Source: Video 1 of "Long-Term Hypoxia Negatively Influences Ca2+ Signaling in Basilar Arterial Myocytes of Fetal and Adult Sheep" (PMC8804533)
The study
The authors image calcium in smooth muscle cells (myocytes) within the wall of basilar arteries from fetal and adult sheep kept at low altitude or at 3,801 m for more than 100 days, with or without raised potassium to depolarize the cells.

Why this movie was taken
It is the recording behind a representative image of whole-cell calcium recordings. By the text and file order it shows an adult sheep artery strip, pinned flat (en face), in 30 mM potassium; the altitude group is not stated. The match is not certain: the frames label three regions (ROI 27, 102, 117), while the figure legend mentions two. Grey level is Fluo-4 fluorescence, brighter when cytosolic calcium rises. Single confocal view, focused on the myocytes just below the internal elastic lamina, optical section about 5.4 µm. Arrows mark the regions measured. Recordings were 300 frames, about 0.78 s apart (234 s); the file opens with a university logo, so playback may not match this. Scale bar 10 µm. No clock.

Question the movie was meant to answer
How does calcium behave over time in individual myocytes of the depolarized artery wall?

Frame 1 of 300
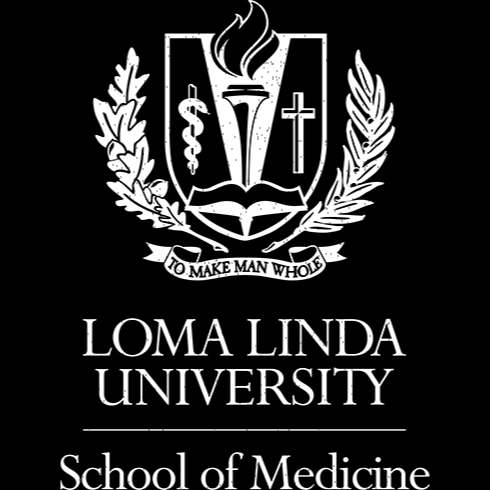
The system is the muscular wall of a sheep basilar artery, which supplies the brainstem and hindbrain. Its myocytes lie just beneath the internal elastic lamina, packed side by side, and their shortening narrows the vessel. Cytosolic calcium sets that force: calcium binds calmodulin, which activates myosin light-chain kinase, and phosphorylated myosin then pulls on actin. In arterial muscle generally, calcium enters through voltage-gated L-type channels and is released from the sarcoplasmic reticulum through ryanodine and IP3 receptors, while SERCA and plasma-membrane pumps and exchangers clear it.

Raising potassium to 30 mM, the probable condition here, shifts the potassium equilibrium potential and depolarizes the myocytes, so L-type channels should open more often. The experiment asks how each cell handles that sustained drive. Fluo-4 could report a steady plateau, repeated whole-cell oscillations or waves along a cell, and comparing neighbours would show whether they act together or independently.

The artery's present state cannot be judged, because this opening frame carries only the university's crest and contains no tissue or Fluo-4 signal. If the solution was already in place, the myocytes were probably depolarized when recording began, but their resting calcium, activity and synchrony await the first tissue frames.

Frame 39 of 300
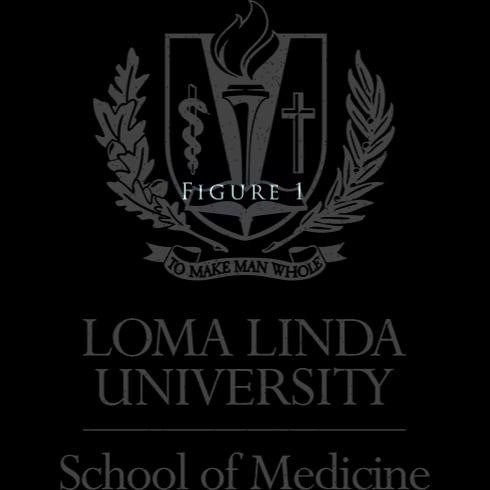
The myocytes are still out of view, so nothing can be said yet about their calcium. The fading crest and the "Figure 1" title replacing it are edited titles, and the dimming is not a fall in Fluo-4 signal. The title does tie the clip to the study's first figure, which fits the expected whole-cell calcium recording but does not confirm the potassium level or the altitude group.

These titles affect how the cells' kinetics can be read later. At least 39 of the file's 300 frames contain no tissue, so file frames cannot map one-to-one onto a full 300-frame recording at 0.78 s each. The order of calcium rises and their relative timing between neighbouring myocytes should still be readable, but absolute oscillation periods will be uncertain. The first tissue frame also need not mark the onset of depolarization, because the cells may already have settled into a sustained response.

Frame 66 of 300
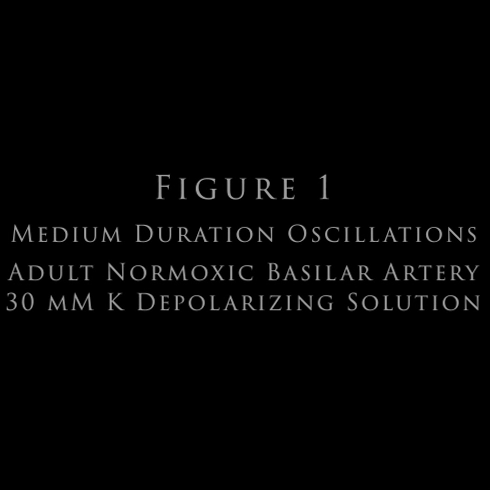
The myocytes are still unseen, but the title card now settles the condition. This is an adult normoxic (low-altitude) basilar artery in 30 mM potassium, so the potassium level and altitude group that earlier notes left open are now stated. Any activity seen should therefore reflect depolarized adult muscle without long-term high-altitude hypoxia.

With typical intracellular potassium near 140 mM, this solution would move the potassium equilibrium potential to roughly −40 mV. In arterial muscle, L-type channels at such voltages can stay partly open and give a sustained calcium influx. Steady influx alone would favour a plateau, so the "medium duration oscillations" named by the authors would need feedback, probably cycles of sarcoplasmic reticulum filling and release, or calcium-dependent changes in channel opening. The title is the authors' classification; no Fluo-4 rise or fall has yet been shown to support it.

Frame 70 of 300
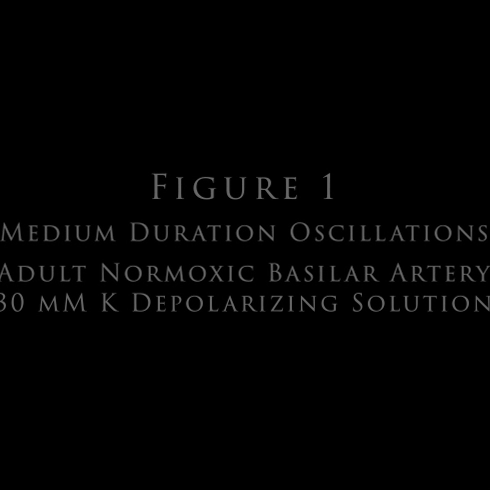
The myocytes remain out of view, so this interval says nothing new about their calcium. Only the title card has dimmed, which is an editing fade and not a fall in Fluo-4 signal. The stated condition is unchanged: adult low-altitude artery in 30 mM potassium.

With at least 70 of the file's 300 frames now spent without tissue, fewer than 231 can show the muscle, so the file either omits or compresses part of a 300-frame recording. When the myocytes appear, the "oscillations" label can be tested directly: a cell that oscillates should rise, fall and rise again, whereas one held by steady L-type influx should stay raised. Because potassium depolarizes all the cells together, any neighbours that peak at different times would suggest that each cell's own store release and calcium clearance probably set its timing.

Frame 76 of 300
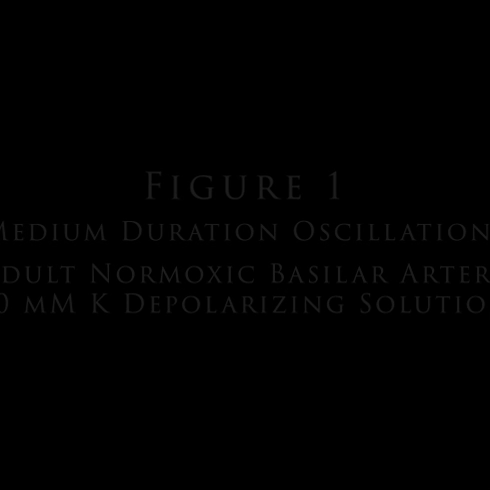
The myocytes are still not in view, so their calcium response to 30 mM potassium remains unobserved. The title card has almost faded out, which carries no information about Fluo-4 or the cells. At most 224 of the file's frames are left to show tissue.

The fade does affect how the first tissue frames should be read. If the recording fades in the same way, every myocyte will seem to brighten together, mimicking a synchronous calcium rise across the wall. Arrows, labels and dark gaps between cells should then brighten in proportion, whereas a real rise would lift Fluo-4 in the myocytes and leave the annotations unchanged. Calcium changes can be judged with confidence only once those fixed marks hold steady.

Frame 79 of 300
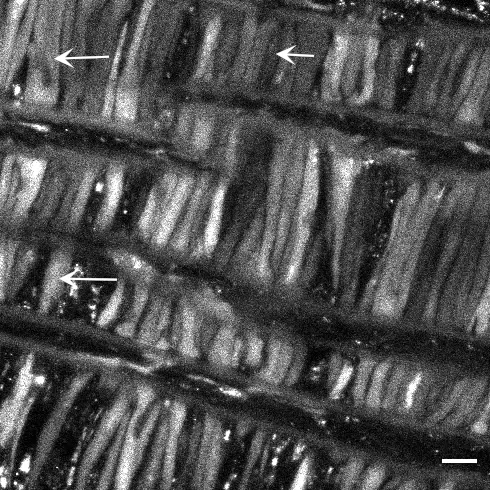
The artery's myocytes are in view at last, and their Fluo-4 signal differs from cell to cell: bright, spindle-like profiles about 3–5 µm wide lie directly beside dim ones. If dye loading is even, calcium is high in some cells and lower in their neighbours under the same 30 mM potassium, as expected if each cell cycles on its own timing. One frame cannot separate this from fixed differences in dye content or depth; only a dim cell brightening, or a bright one fading, would.

The myocytes run parallel, probably around the circumference, and dark bands interrupt them at steep angles. These are probably folds of the wall leaving the thin optical section, so each profile is likely only part of a longer cell. Bright specks in dark gaps are more likely trapped dye or debris than calcium events. The three arrowed myocytes are not the brightest, leaving room to rise. The switch from title to tissue is an edit, not a calcium response.

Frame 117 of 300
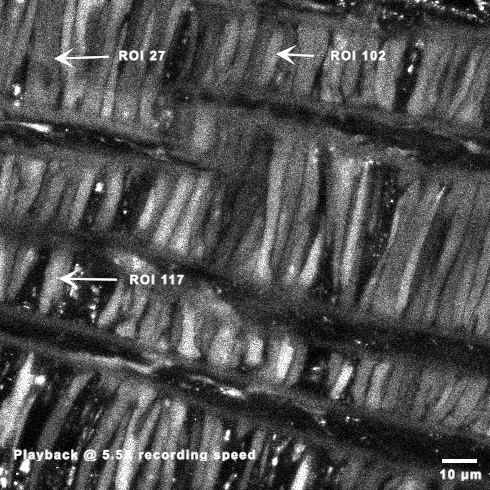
Individual myocytes are raising and lowering their calcium on separate schedules, which settles the question left by the first tissue frame: fixed dye content or depth cannot explain all the bright-dim contrast. In the central band, one of the brightest cells loses its Fluo-4 signal early, while two slender myocytes farther along brighten late, one along most of its visible length. In the ROI 27 band, a myocyte beside the dark gap rises and falls completely, and another nearer ROI 27 starts to climb. A short cell in the band below also rises and is still high. ROI 102's myocyte brightens, ROI 27's dims, and ROI 117's changes little. Specks and folds hold steady, arguing against a focus shift.

Potassium depolarizes all these cells, so unequal timing suggests that local store release, refilling and clearance set each cell's phase, with coupling too weak to synchronize them. L-type influx probably sustains the cycling; the movie cannot separate these sources. The caption gives 5.5x playback, which with images recorded 0.78 s apart makes each file frame about 0.55 s. On that scale the early fall takes about 7–9 s, slow for a single cell but far shorter than the recording. No cell has yet shown a full rise-fall-rise cycle, so repeated oscillation remains unproven.

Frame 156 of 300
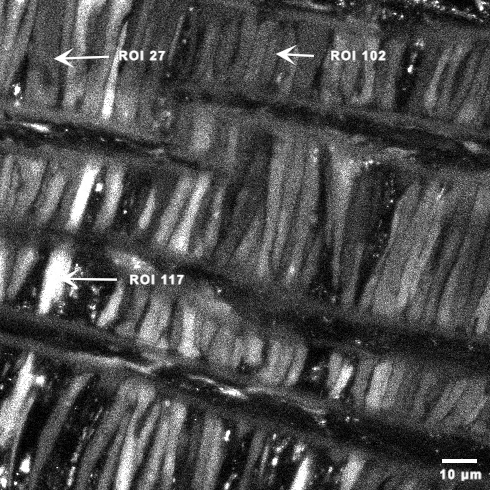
Single myocytes now complete whole-cell calcium transients, each rising and then falling while the 30 mM potassium drive presumably stays constant. In the central band, the late-rising cell beside the dark gap loses its Fluo-4 signal first. The other slender myocyte then peaks and fades, and two cells beyond it respond in turn. The farther of those two peaks and falls first, so this is not a simple wave passing from cell to cell. A broad myocyte next to ROI 27's makes one of the largest transients in the field and is fading by the end, although ROI 27's own cell stays dim. ROI 102's myocyte peaks and returns to a low level, ROI 117's jumps late to one of the brightest signals, and the short cell in the band below has fallen.

A sustained plateau therefore fails for these cells. Store release followed by SERCA and membrane extrusion probably ends each event, though intermittent channel opening could also contribute. Most of these events last about 12–20 s at half height, within the 6–40 s that the same group calls medium duration in sheep cerebral arteries (PMC11573761). With cells out of phase, the wall could hold steadier tone than any one myocyte. No cell has yet shown two full rises.

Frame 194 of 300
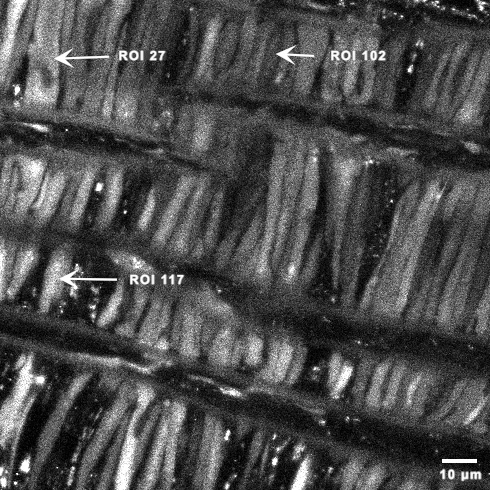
One myocyte in the central band now gives the first full high-low-high course: it was bright in the first tissue frame, fell within seconds, stayed low, and here fires a sharp transient that is over in about 10 s at half height. Its two peaks lie at least 50 s apart, so this cell repeats under presumably constant potassium. ROI 27's myocyte starts a similar return, having faded earlier, stayed low, and now rising along its visible length. ROI 117's calcium holds high, bright enough to saturate the display, then declines and is still above its darkest surroundings, while ROI 102's stays low. The cell beneath the ROI 102 label completes an event of about 11 s, half as long as ROI 117's, so duration as well as timing differs between cells.

Near the repeating cell, one myocyte is already bright, a second joins it, and the repeating cell peaks last, as the others begin to fade. This overlap could reflect weak local coupling through gap junctions, or chance, since other nearby cells do not join in. SERCA reuptake and extrusion probably produce the falls. L-type entry could then refill the stores until release becomes possible again, but Fluo-4 reports only cytosolic calcium, so this cycle remains an inference.

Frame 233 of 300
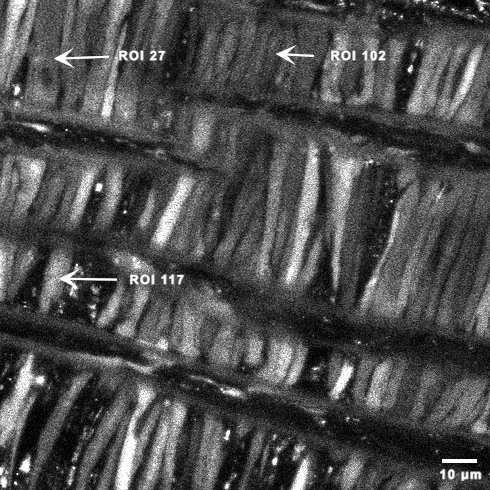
ROI 27's myocyte now completes a cycle: its earlier fall and quiet period are followed by a second rise, a peak and another fall. This adds to the evidence for repeated oscillation under constant potassium. Its calcium stays above half height for about 17 s, then falls over about 10 s, rising and falling almost together along the visible cell. Such an end suggests that release or entry shuts off and SERCA and extrusion then dominate. ROI 117's first transient also finishes, reaching a low level early in the interval after a decline of roughly 15 s. The two cells therefore clear calcium at broadly similar rates, the more so because ROI 117's peak saturated the display and its shape is less certain. ROI 102's stays low.

In the central band, one long myocyte peaks and fades, a second peaks about 6 s later, and a third beyond a dark gap is still rising. The cell between the first two stays dim, so simple cell-to-cell spread is unlikely. Several neighbours at the far end of the ROI 102 band do rise together, perhaps through local coupling.

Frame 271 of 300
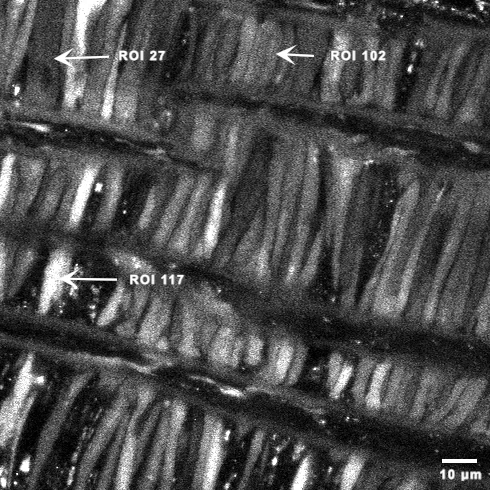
ROI 117's and ROI 102's myocytes both make a second calcium transient, giving clear rise-fall-rise courses under presumably constant potassium. ROI 117's signal creeps up first, then climbs faster from about frame 258 to among the brightest in the field, roughly 63 s after its first rise. ROI 102's repeats at the same height as before, about 70 s after its first peak, so its response is not running down, while ROI 27's stays low. The short repeating cell in the central band climbs to its third peak, about 52 s after the second, and an oblique myocyte beside it rises and fades before it, so adjacent cells can occupy opposite phases. The long bright cell drops by frame 246 and its tapered neighbour only by 258.

The broad myocyte next to ROI 27's also fires again, brightest at its outer visible end but rising almost together along its length. This looks like a whole-cell rise; a wave fast enough to cross the cell within an image or two cannot be excluded. Regenerative release through ryanodine or IP3 receptors is a likely cause: in fetal sheep cerebral arteries under the same potassium, ryanodine reduced the number of whole-cell events (PMC11573761). Slow store refilling probably sets the long pauses.

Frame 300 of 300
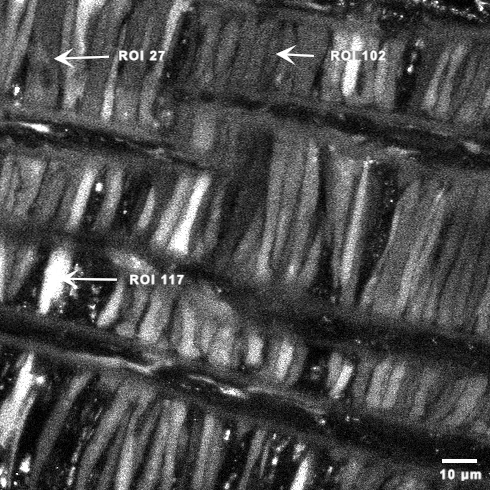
Individual myocytes are still cycling out of phase as the clip ends, with no drift toward a shared plateau or common rhythm. In the central band, the short repeating cell loses its Fluo-4 signal between about frames 276 and 292. A myocyte close beside it rises as it falls. Its lower visible end leads by only about 1–2 s, too little at this frame rate to establish a wave. Coupling is possible, but during the short cell's previous transient this same neighbour was already high and fell with it, so the order is not fixed. The slender myocyte beside the dark gap climbs from low to bright, and the cell beneath the ROI 102 label fires again; both are repeats, about 100 s or more and about 63 s after their earlier peaks.

ROI 117's second transient stays high to the end, ROI 102's second has faded, and ROI 27's stays low. A steady depolarizing drive therefore does not dictate when each cell fires, and the pause differs between cells. L-type entry probably keeps stores supplied, while release and clearance set each cell's duration and pause. Without channel or store blockers, the movie cannot establish those roles, nor does it measure force.

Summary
Basilar artery myocytes set vessel tone through cytosolic calcium, which activates contraction. In arterial muscle generally, depolarization opens L-type channels, stores release calcium, and SERCA and extrusion clear it. Here, adult low-altitude myocytes in 30 mM potassium raise and lower Fluo-4 signal individually. Tissue is visible from frame 79 and shows 157 distinct images. At 0.78 s each, which fits the stated 5.5x playback, the clip covers about 122 s, roughly half of a 234 s recording; times below use that scale.

By frame 117 (about 21 s), neighbours were rising and falling separately, and by 156 (about 42 s) several had completed transients. Most events last 10–25 s at half height. ROI 27's cell fell early, was half-way up again at 194 (about 63 s), and had fallen by 233 (about 84 s). ROI 117's rose near 148 (about 38 s), was low again by 205 (about 70 s), rose again near 263 (about 101 s) and stayed high at 300. ROI 102's made two equal transients, peaking near 26 and 96 s. A short cell in the central band fired three times, about 52 s apart. No common rhythm emerged. Steady influx probably sustains cycles whose timing each cell sets through release, refilling and clearance; these roles were not tested.

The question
The movie answers the question clearly for the general pattern and partly for rhythm. In many individual myocytes, calcium rises almost together along the visible cell, stays up for about 10–25 s, and falls, mostly out of phase with neighbours. Frames 79–156 show independent rises and falls; frames 117–271 show two full transients in ROI 102's cell; frames 79, 176 and 271 show the three bright phases of the short central cell. Pauses between events range from about 30 s to more than 100 s between cells. Few cells complete more than two events, so regular periodicity is suggested in one cell and unproven in general. With no recording before potassium, the movie cannot show that depolarization caused the activity.

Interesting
One cell may keep a steady beat. The short central myocyte is bright at the first tissue frame, near 176 and near 271, intervals of about 53 s or more and 52 s, while its neighbours follow other timings. This suggests an internal clock such as store refilling. I am sure of the three events, unsure of the clock, since its first peak may precede the tissue frames. A longer recording, with partial SERCA inhibition to slow refilling, would test whether the interval lengthens.

Small groups sometimes rise together. Two myocytes at the far end of the ROI 102 band peak within one file frame of each other near 236, although their previous peaks were farther apart, and adjacent central cells are often in opposite phase. This could mean patchy gap-junction coupling or coincidence; confidence is low. A gap-junction blocker and a test against shuffled timings would separate them.

One myocyte at the edge of the lowest band stays very bright throughout, while other cells in that band brighten and fade, for example near 233 and 271. It could hold a calcium plateau, be injured, or contain more dye, and part of its signal saturates the display. Confidence is low. Ratiometric dye, a viability stain and calcium removal would distinguish these.

